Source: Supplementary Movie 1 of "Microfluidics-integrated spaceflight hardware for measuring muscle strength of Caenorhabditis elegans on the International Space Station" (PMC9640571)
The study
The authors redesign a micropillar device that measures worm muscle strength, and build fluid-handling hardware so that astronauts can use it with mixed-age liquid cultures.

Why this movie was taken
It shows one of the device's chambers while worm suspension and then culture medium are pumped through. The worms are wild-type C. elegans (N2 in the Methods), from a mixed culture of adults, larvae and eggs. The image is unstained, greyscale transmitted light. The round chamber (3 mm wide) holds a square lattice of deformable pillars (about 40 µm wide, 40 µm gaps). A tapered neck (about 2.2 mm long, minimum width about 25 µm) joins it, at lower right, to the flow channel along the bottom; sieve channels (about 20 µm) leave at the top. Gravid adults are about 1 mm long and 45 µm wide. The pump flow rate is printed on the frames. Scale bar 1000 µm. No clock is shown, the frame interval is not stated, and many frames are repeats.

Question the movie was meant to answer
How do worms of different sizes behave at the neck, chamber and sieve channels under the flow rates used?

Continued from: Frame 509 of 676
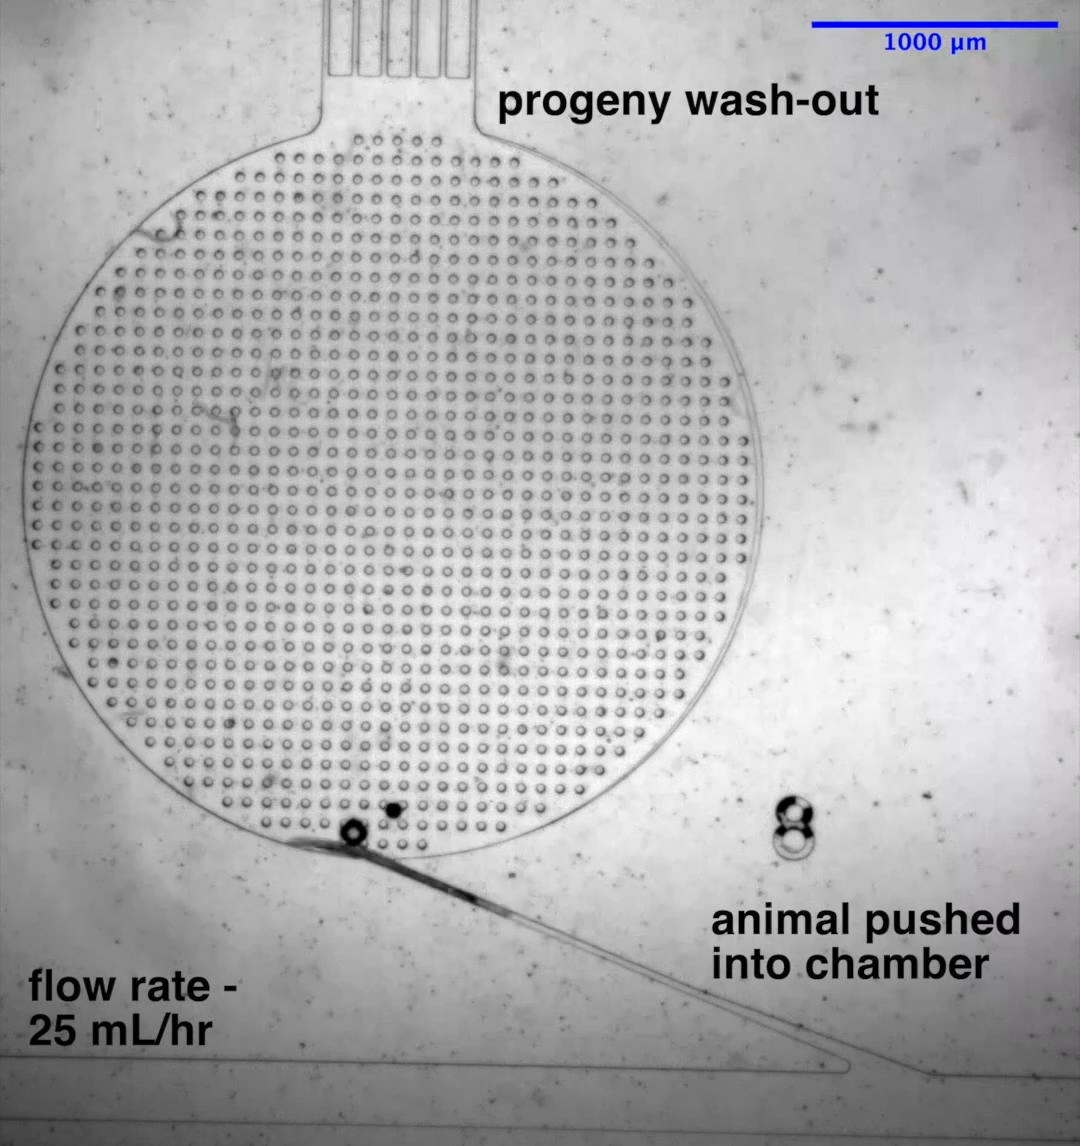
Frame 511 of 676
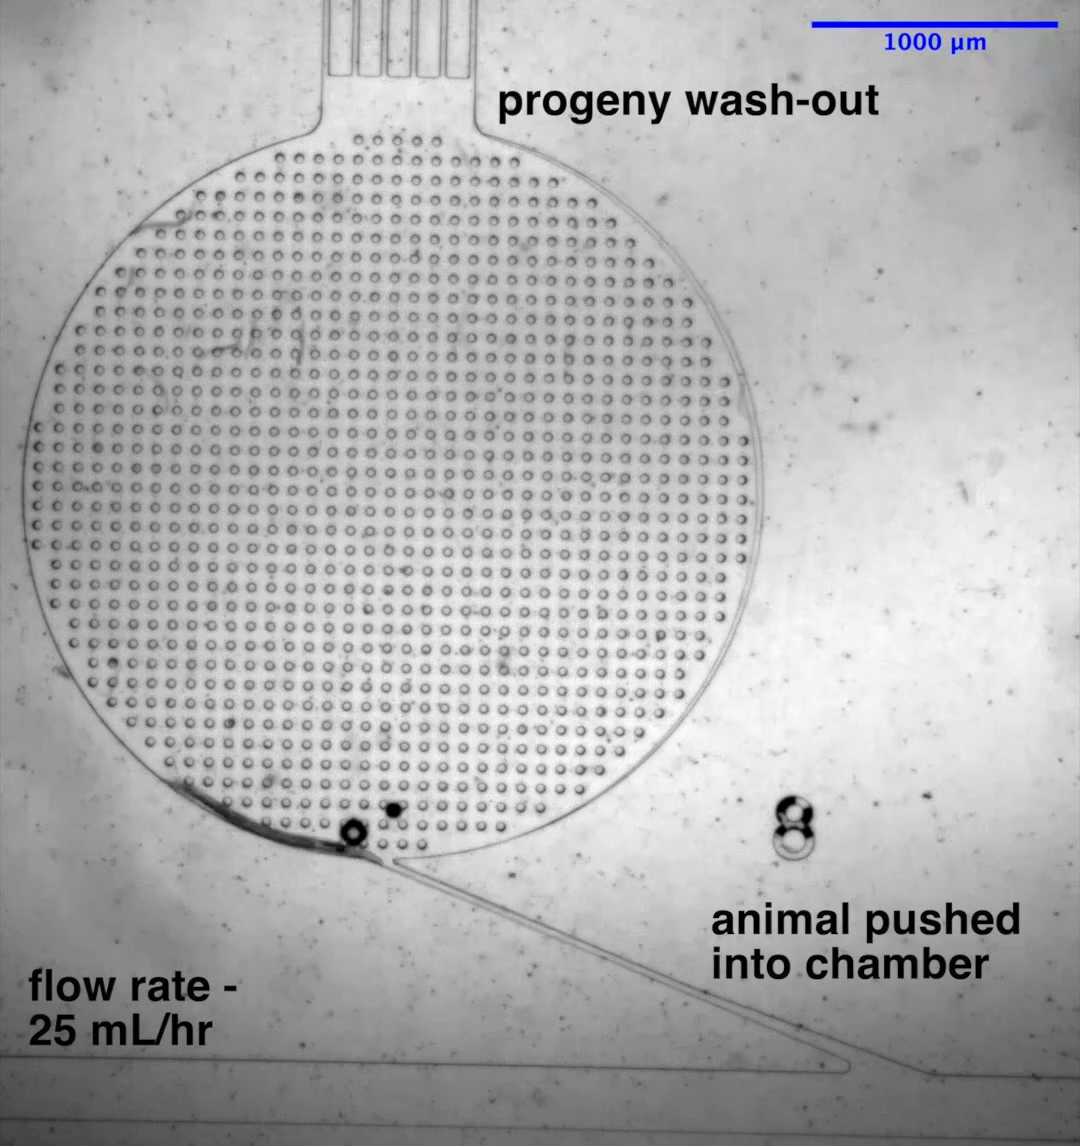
The adult has cleared the neck at 25 mL/hr, the first seen to load. Its whole body slips inward by about 0.5 mm, with the dark rear patch and trailing end moving as far as the front, and only the tapered trailing tip remains at the inner mouth. This is much more than in the preceding interval and takes only two frames. As less body touches the walls, friction probably drops and the same pressure ejects it, although skipped time or active crawling could contribute.

Still about 0.9 mm long, the body now curves along the chamber wall and looks broader than in the neck, so its cuticle and internal pressure have probably restored its width. It has not yet entered the pillar lattice, so the curve says little about muscle force.

The faint mid-lattice worms now lie roughly 0.2–0.3 mm nearer the sieves, consistent with flow returning as the plug opens, though swimming is possible. The sieve-side wall worm straightens but stays; no exit is seen.

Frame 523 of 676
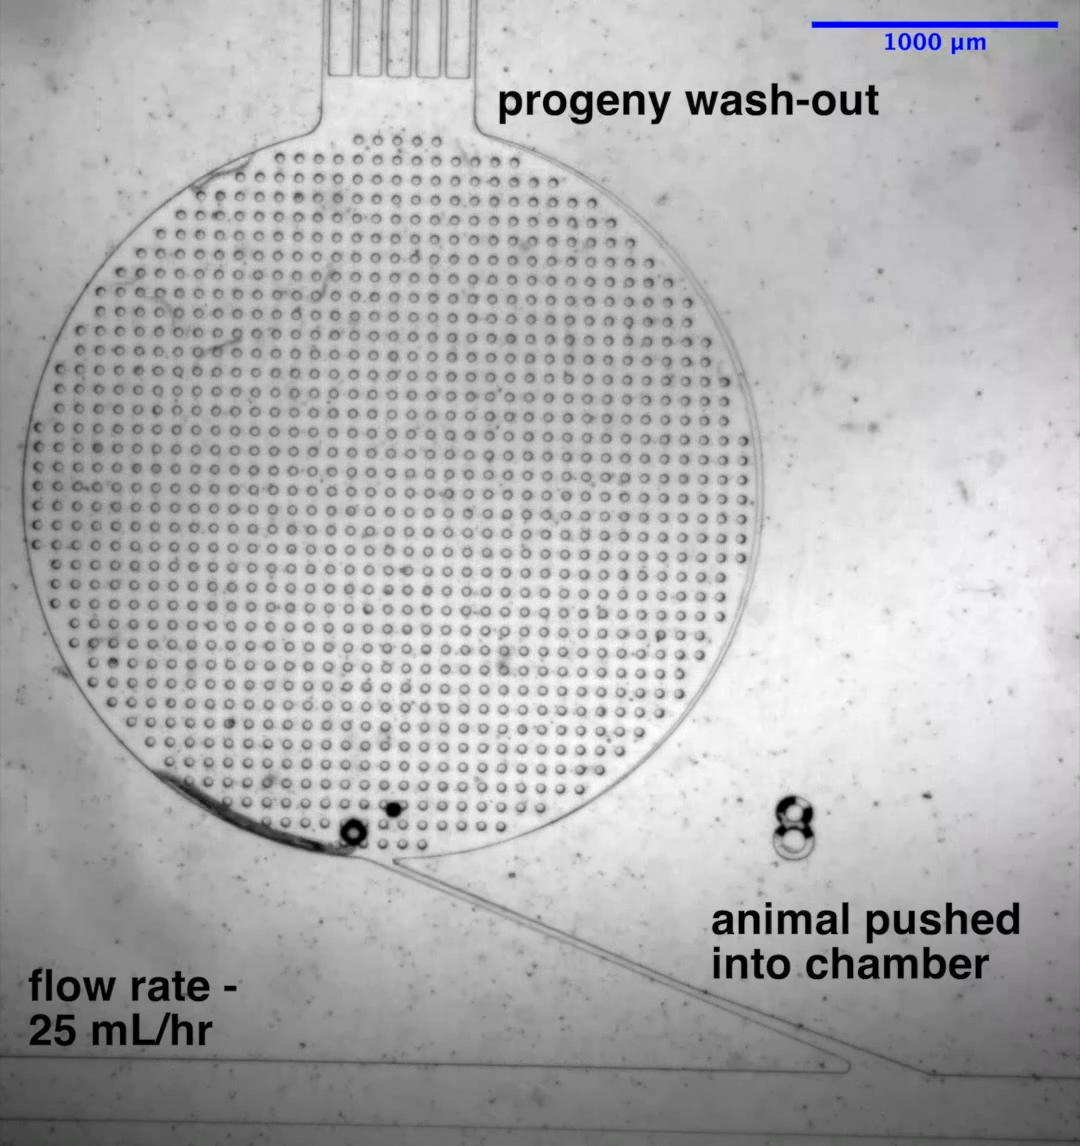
The adult is now wholly inside the chamber, and its rapid passage ends once the neck no longer squeezes it. Its tapered trailing tip clears the inner mouth, yet the body moves less than 0.1 mm further along the wall at an unchanged 25 mL/hr, far less than in the jump just before. With no tight seal around it, fluid can probably pass the worm instead of pushing on it like a piston. Its body keeps the wall's curve and lies beside the outer pillars, so it is still not crawling through the lattice and this posture can't report muscle strength.

The sieve-side wall worm, which long held its place, travels about 0.3 mm along the wall toward the sieves in uneven steps. A mid-lattice worm also shifts that way, while a neighbour stays almost fixed. That fits stronger flow through the opened neck, but such uneven movement also fits swimming or gripping between pillars. No small worm is seen entering the sieves.

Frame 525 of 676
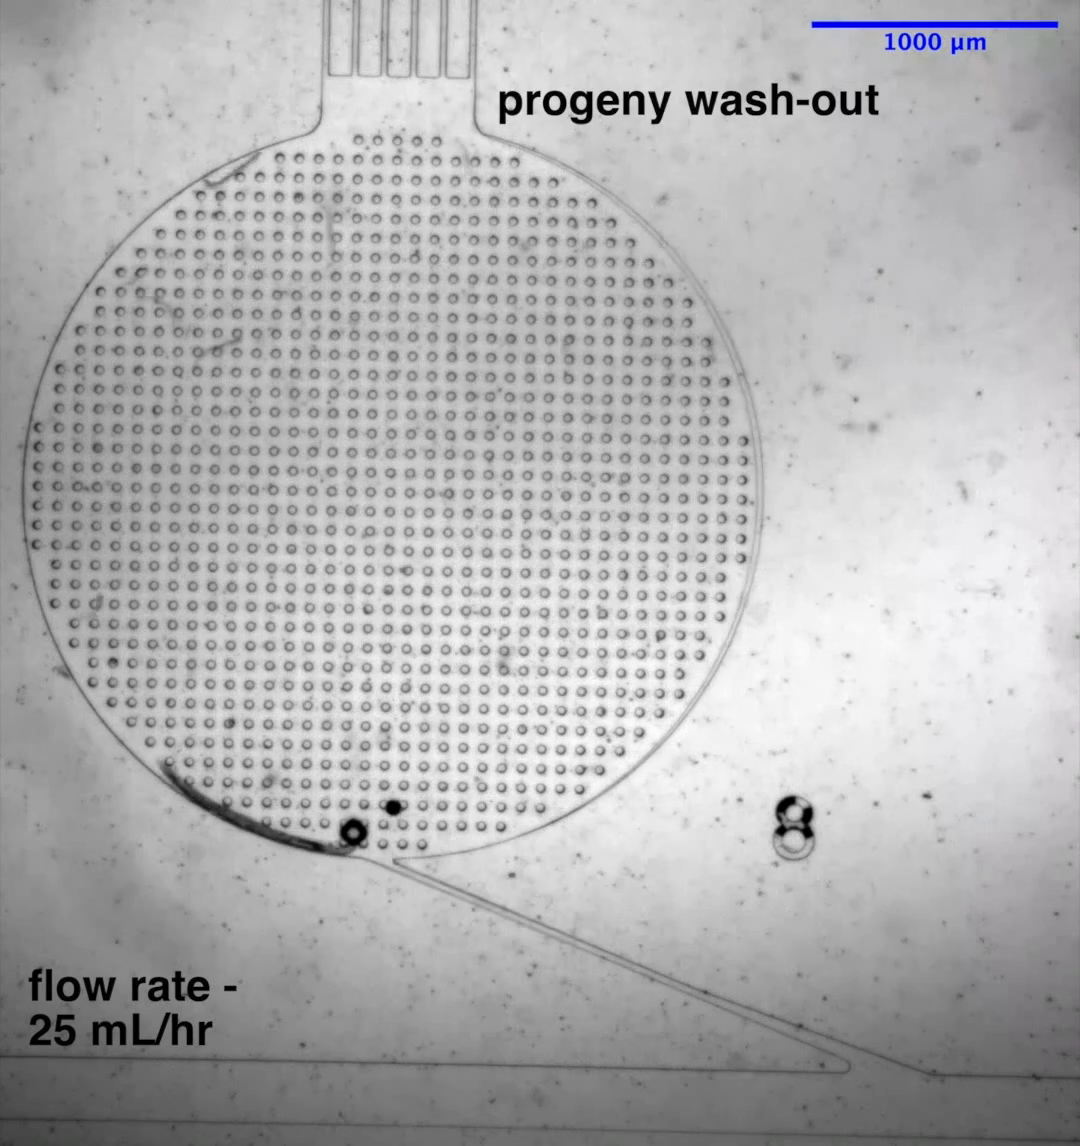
The loaded adult is probably beginning to bend under its own muscles now that the neck no longer holds it straight. Its leading end lifts about 0.05 mm off the chamber wall toward the outermost pillars, while the middle and trailing end stay where they were. A change confined to one end fits local body-wall muscle contraction better than pressure, which moved the whole body together in the neck; flow past the tip could still deflect it. If it is active, the worm has survived the squeeze able to move, but this is one small bend, and no pillar is clearly deflected.

One mid-lattice small worm travels roughly 0.2 mm toward the sieves and straightens along that direction, while its neighbours stay almost fixed. The sieve-side wall worm creeps about 0.05 mm the same way, still hooked. The shared direction fits flow through the open neck at 25 mL/hr, but the unequal distances suggest that swimming or gripping pillars also matters. None is seen entering the sieves.

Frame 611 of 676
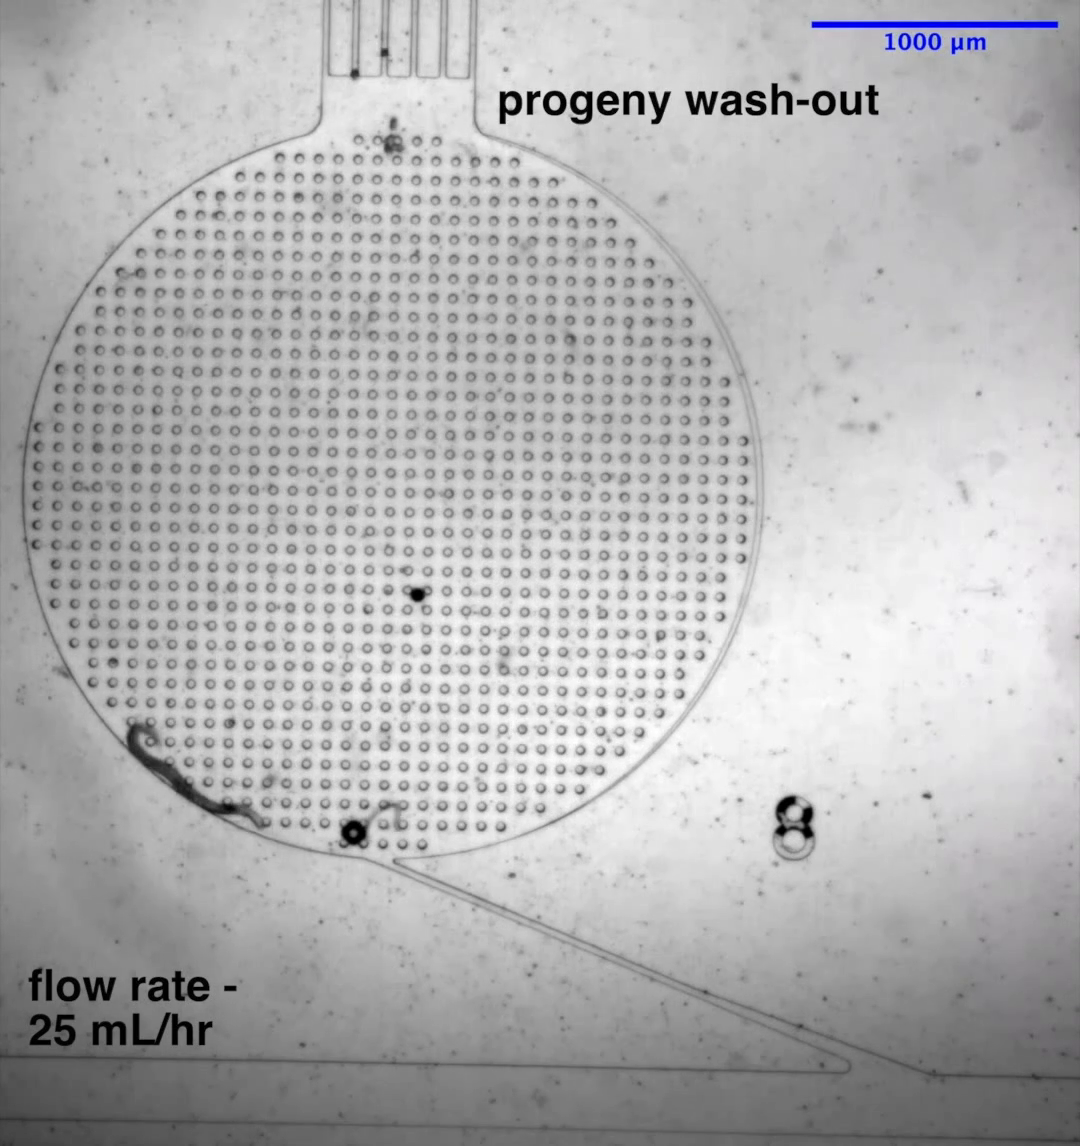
The adult is now clearly bending with its own muscles, so it survived the squeeze through the neck. It first shifts about 0.2 mm along the wall away from the inner mouth. Its trailing end curls and straightens, then its leading end tightens into a hook around the outer pillars while the rear bends between others. These local, opposing bends fit alternating contraction of dorsal and ventral body-wall muscle better than passive deflection by flow. Pillars that stay visible beside it don't shift measurably, so no force can be read.

With the neck open at 25 mL/hr, the chamber is partly clearing. A mid-lattice worm is swept into the space before the sieves and vanishes first; the sieve-side wall worm follows along the outlet wall and vanishes too, as does another from the opposite shoulder. None is caught inside a channel, so these are probable exits. About nine small worms dwindle to about five, at least one of them new beside the inner mouth. Egg-sized dark objects, about 30 by 55 µm and probably eggs, appear beyond the inner mouth and cross almost the whole lattice quickly, while a few larvae near the edges hold their places. One object lodges at a sieve mouth, one inside a channel, and others clump at the last pillars. A small bubble travels the same way before catching among pillars. This supports the plug having weakened chamber flow.

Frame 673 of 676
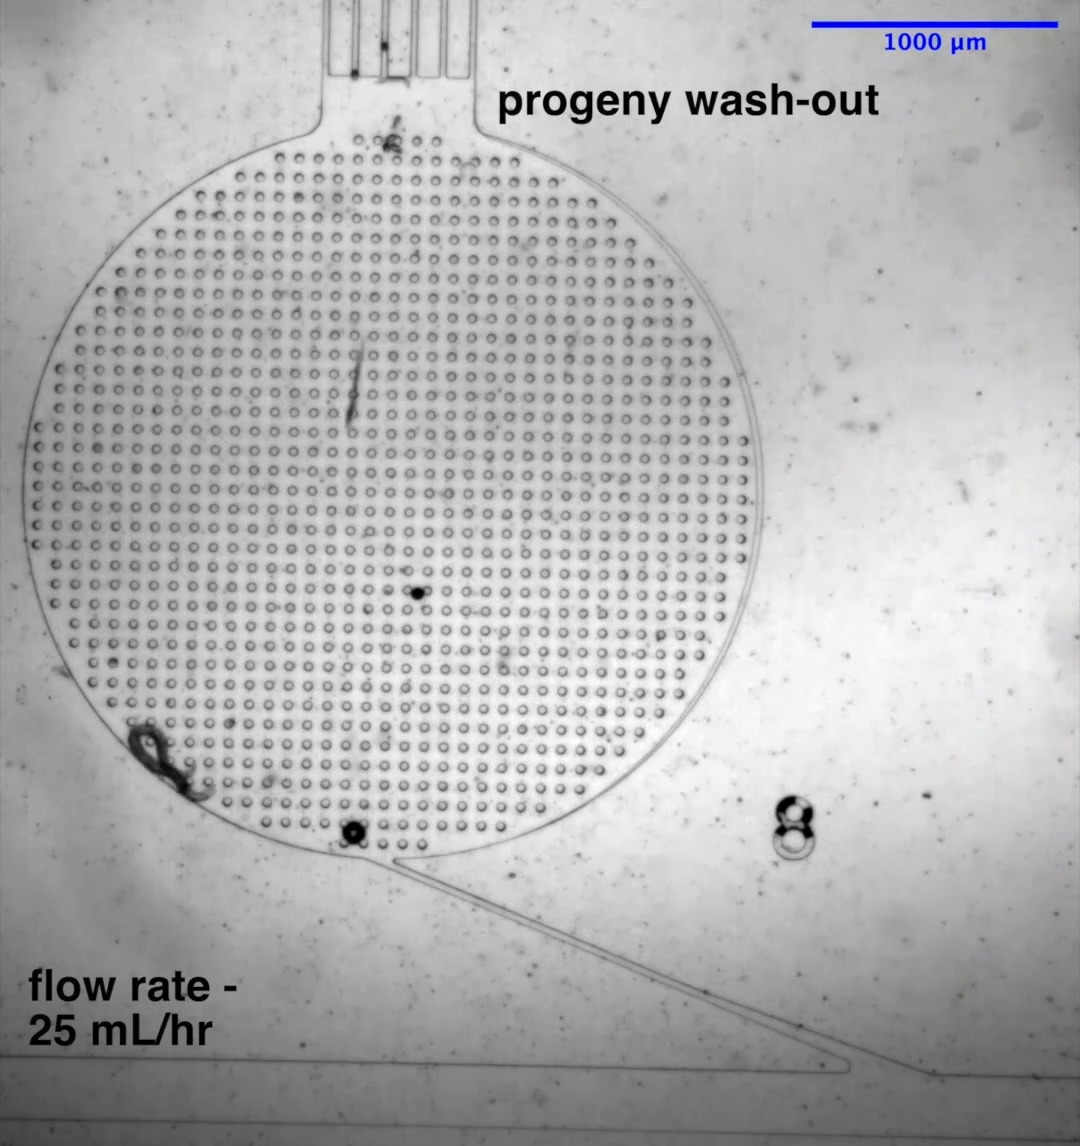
The system now keeps the adult while the open neck lets small worms be carried across the chamber at 25 mL/hr. The adult closes its front hook into a loop around one pillar, then late on draws its trailing end about 0.25 mm along the wall into a compact, folded posture. The looped end finishes in a fine whip, whereas the trailing end is pale, blunt and about 0.2 mm long ahead of a dark band, like a pharynx before the gut. The worm therefore probably entered tail first, and its head is now being pulled back. This strengthens the case for active body-wall muscle, but it stays at the lattice edge without clear pillar deflection, so no force can be read.

One small worm that had lingered mid-lattice is swept to the sieves, lies across the openings and is gone, probably out. A larva-sized worm, the one beside the inner mouth, crosses nearly the whole lattice, bending as it goes. A straight worm about 0.5 mm long then enters and travels about 1.7 mm. Such fast, directed travel fits flow aligned with the gaps better than swimming alone. Fainter worms move more slowly, and a few near the edges hold their places.

The first crosser puts one end into the sieve channel that already holds an egg-sized object, doesn't get through, and ends folded across the openings. Orientation, bending and that blockage probably delay exit, while the neck keeps admitting young, so clearance isn't complete.

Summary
The device sorts *C. elegans* by size because larvae pass narrow gaps, while adults must be squeezed through by pressure acting on a soft, pressurised body. No clock is shown, so times are frame numbers. At 7 mL/hr, one large worm slid back from the neck by about 0.4 mm (1–7), and large worms caught at the entrance were then lost (by 91). Another adult drew in (119–123), entered wholly (by 207) and stalled, its friction probably matching the push (by 283). It lay about 0.2 mm deeper once the caption read 25 mL/hr (285), across a probable time skip. It held there until the device walls began to bulge, then slid with increasing speed (about 425–493) and cleared the neck (511), with only its trailing tip at the mouth. It then bent actively (by 611) and was still in the chamber, looped at the lattice edge, at 673. Small worms drifted to the sieves while the neck was open, slowed or stopped during the plug, and partly cleared afterwards, while new ones and probable eggs kept arriving.

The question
The movie answers partly. At the neck, larvae pass at 7 mL/hr; a large worm can slip back (1–7), or enter and stall (123–283). One adult passed under a 25 mL/hr caption (285–511), but it moved only as the channel and chamber visibly swelled, so pressure, rather than the nominal rate, seems to matter. That is one animal, with skipped time and no repeat. In the chamber, the adult was retained and moved (511–673). Small worms drifted toward the sieves by about 0.6 mm per 100 frames with the neck open at 7 mL/hr, a third of that once the adult entered, and not at all while it was wedged at 25 mL/hr. At the sieves, larvae were caught inside channels and then gone (two at 75, one at 195), so exit works at 7 mL/hr. Worms lying crosswise were delayed, one of them until about 219; egg-sized objects lodged (583–673), and one larva ended folded across the openings (673). After loading, several small worms disappeared through the outlet, probably exiting, but clearance was incomplete. Measurable pillar deflection is not shown.

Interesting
First, the adult stayed wedged for about 130 frames under the 25 mL/hr caption, then slid as the chamber and flow channel bulged and the bubble shrank (about 417–497). Pressure probably lagged the pump setting because soft tubing and walls stored the flow; body fluid redistribution or crawling could add to it. I'm confident of the timing, fairly sure of the pressure reading. Test: record inlet pressure with live and paralysed worms and cuticle mutants.

Second, the squeezed adult, probably loaded tail first, bent actively yet stayed looped at the lattice edge (611–673). This could be a temporary response to compression, an escape-like turn, or wall guidance. I'm fairly sure of the movement, not of any harm. Test: compare bending and later pillar force with worms loaded head first, or through a wide neck, and image muscle calcium.

Third, after loading, probable eggs crossed the lattice within about 30 frames, while a few larvae near the chamber edges held their places for much longer (525–675). They may grip pillars or swim against flow, but slower flow near the edges could suffice; my confidence is low. Test: map flow with beads and compare paralysed or touch-insensitive larvae.

